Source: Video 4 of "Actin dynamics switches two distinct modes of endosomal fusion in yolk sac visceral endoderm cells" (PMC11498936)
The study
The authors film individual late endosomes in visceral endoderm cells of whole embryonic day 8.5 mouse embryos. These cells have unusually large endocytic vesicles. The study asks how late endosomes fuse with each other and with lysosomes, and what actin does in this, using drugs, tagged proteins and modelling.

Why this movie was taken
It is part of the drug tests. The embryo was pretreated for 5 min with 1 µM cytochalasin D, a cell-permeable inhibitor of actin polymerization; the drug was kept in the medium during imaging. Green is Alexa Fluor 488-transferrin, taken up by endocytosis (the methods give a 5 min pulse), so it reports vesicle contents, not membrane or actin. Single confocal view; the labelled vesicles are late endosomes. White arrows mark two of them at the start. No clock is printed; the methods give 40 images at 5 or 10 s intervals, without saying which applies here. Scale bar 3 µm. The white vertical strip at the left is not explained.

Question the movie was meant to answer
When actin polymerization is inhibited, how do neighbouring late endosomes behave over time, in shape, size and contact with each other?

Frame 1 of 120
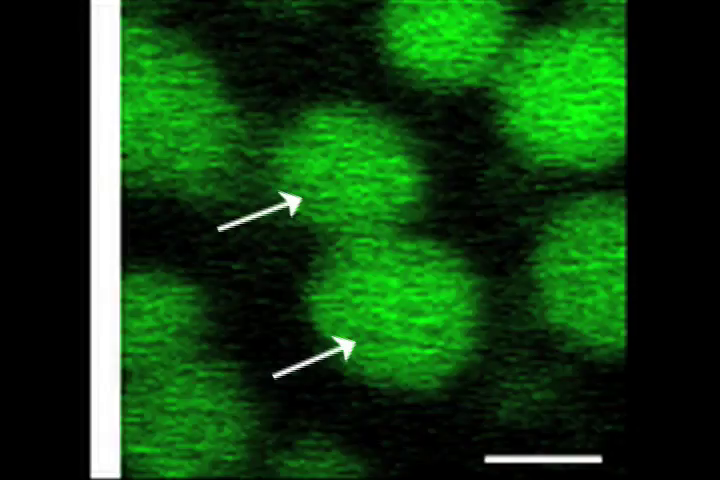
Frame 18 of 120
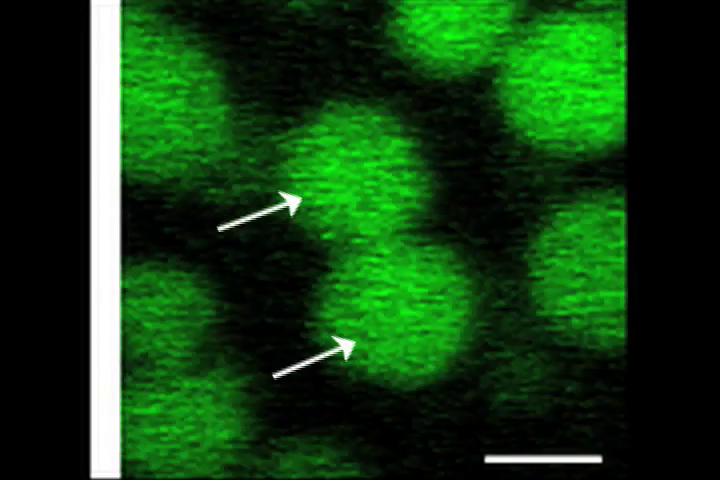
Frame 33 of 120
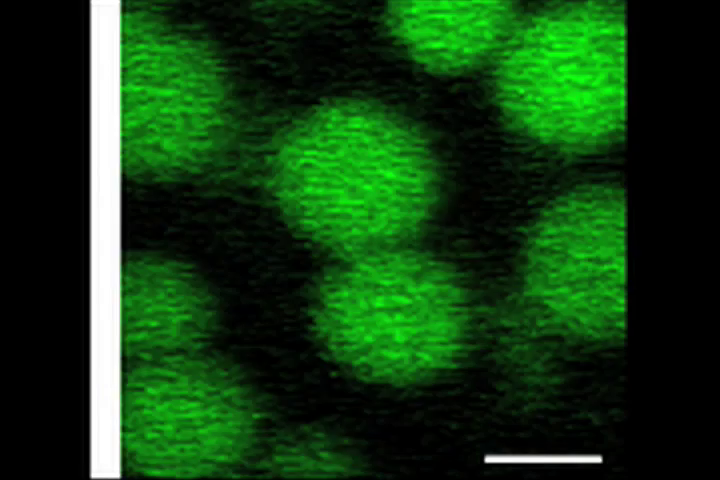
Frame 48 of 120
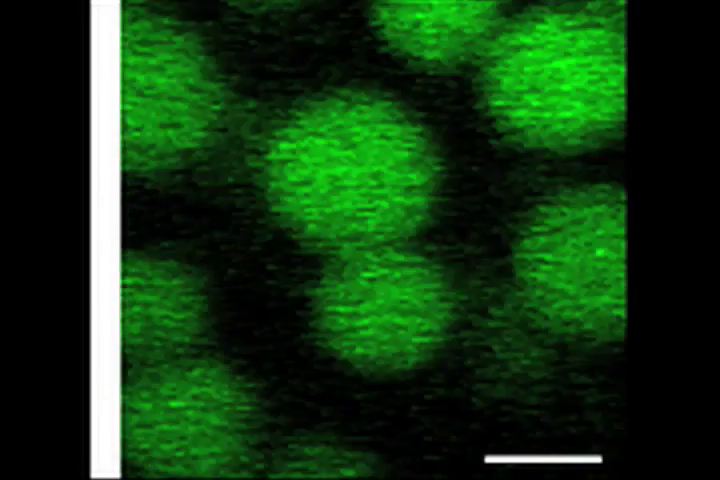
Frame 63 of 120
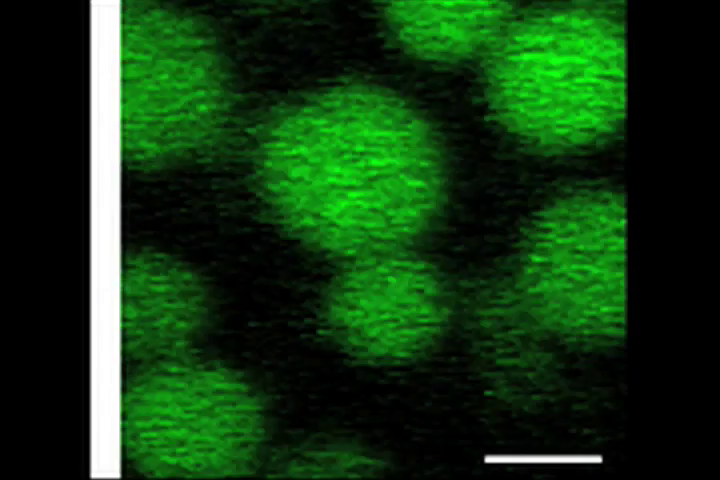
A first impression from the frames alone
Fusion under cytochalasin D proceeds as slow drainage through a neck that never widens, with both bodies staying round. Seen: the lower endosome falls from about 4.2 to about 1 µm while its partner grows from about 3.7 to about 5 µm. The waist never opens into a dumbbell or pear shape, and from about frame 63 it thins to below 1 µm. Treated as spheres, the volumes sum to about 65 µm³ at the start and about 66 µm³ at the end, which argues against leakage or focus loss. Established: once a pore is open, membrane tension and surplus membrane normally favour neck widening. Inference: something holds the neck narrow, or a force that normally widens it is missing when actin polymerization is inhibited. The system can apparently complete nearly all the transfer by a route distinct from rapid rounding up.

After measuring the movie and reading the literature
Endosome drains into neighbour through unwidened neck
In one pair filmed with actin assembly blocked, one endosome slowly emptied into its neighbour through a narrow connection while both stayed round, which is the 'bridge fusion' that the paper itself reports, counts and shows from what looks like this same event.

What cannot be tested comes first. This movie shows one pair in one plane, without an actin or membrane label, so it cannot show why the neck stays narrow, and no other available movie repeats the 1 µM dose.

What is seen is clear. In 1 of 1 arrowed pair, the lower endosome shrinks from about 4.0 µm to a remnant below 1 µm while the upper grows from about 3.6 to 4.7 µm, and both stay round. Treated as spheres, the volumes sum to 57 µm³ at the start and 55 at the end, so contents appear to pass from one to the other. Donor dimming and fading neighbours show that focus is not perfect, but similar early edges and mirrored volumes make drift an unlikely full explanation. The file holds 40 distinct images.

'Never widens' holds. 'Thins below 1 µm' does not stand as a measurement: blur hides any neck up to about 1 µm until around frame 75. Later the waist is closest to a neckless pair, probably under 0.5 µm, although the synthetic pair was too bright at the waist throughout. In untreated Video 1, 4 of 4 inspected events opened into one body, and 2 of 2 measured reached 3.5-4.3 µm at the waist.

The paper already reports this. It calls it bridge fusion, finds it in about a third of nine fusions at 1 µM against about 3% of 37 controls, models it, and shows what looks like this pair in Figure 7E. A missing actin force is therefore the favoured cause, by the paper's evidence rather than this movie's. Against a simple rule, about two thirds of treated fusions were explosive, one pictured pair rounded up in about 20 s, and untreated fusion with lysosomes also drains. Elsewhere, Arp2/3 inhibition arrests pores of secretory vesicles, but in chromaffin cells actin drives shrinkage.

Two details remain. The donor began larger in this plane, although the model describes the smaller being absorbed; an off-centre cut could mimic this. And apparent area fell about 22% at constant volume, unlike a fixed-area model. The controls are split: 2 of 4 conserved volume and 2 of 4 gained 14-26%, so no general rule follows.

Figure 7E's labels imply about 2.3 s per image, whereas Methods say 5 or 10 s, so rates in seconds should not be quoted.

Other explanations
1) Focus drift or two unrelated size changes. For: single plane, neighbours drift and fade, donor dims. Against: volumes mirror each other over 40 images, early edges alike, remnant stays attached. About 7%.
2) Wide neck outside this section. For: single plane, no 3D data, so not directly tested. Against: centres stay about 3.5 µm apart until about frame 96, whereas widely open pairs in Video 1 merge in a few images. About 4%.
3) Donor drains into an unseen lysosome and the partner grows independently. Against: conserved sum. About 4%.
4) Within bridge fusion, a scaffold or actin remnant actively clamps the neck (the first reader's first option). Untested here; the paper's model needs no clamp. About 10% as a contributor.

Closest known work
PMC11498936 (opened, the source) is the nearest: same experiment, apparently the same event, same conclusion. What is left as new is only the size order and the volume/area bookkeeping of this pair. PMC10501449 (opened passages): Drosophila secretory vesicles; Arp2/3 inhibition arrests fusion pores at about 0.5 µm against about 1.6 µm; same idea of branched actin widening the pore, but exocytosis, and the vesicles stall. PMC5013665 (opened passages): latrunculin A or cytochalasin D stops or slows shrinking of fused vesicles in chromaffin cells; opposite sign. Roberts et al. 1999 and Nicot et al. 2006 (not opened; known only through): bridge versus explosive fusion was already described. PMC4686765 (listing only): Arp2/3 and cargo expulsion. Searches in checks gave nothing closer.

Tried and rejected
120 frames as time points: only 40 are distinct. 'Neck below 1 µm from frame 63': threshold-dependent, and blur forbids a width before about frame 75. Brightness as a test of content mixing: both start equally bright (170 and 176), so it cannot. Remnant fits below about 1 µm: brightness and radius trade off. Width across the upper body: contaminated by haze on its left, replaced by outward edges. Control waist readings of 0 (event A2) mean a dark gap before fusion or a tracking window off the body afterwards, and were not used. Volume conservation as a general rule of these fusions: only 2 of 4 controls, so dropped.

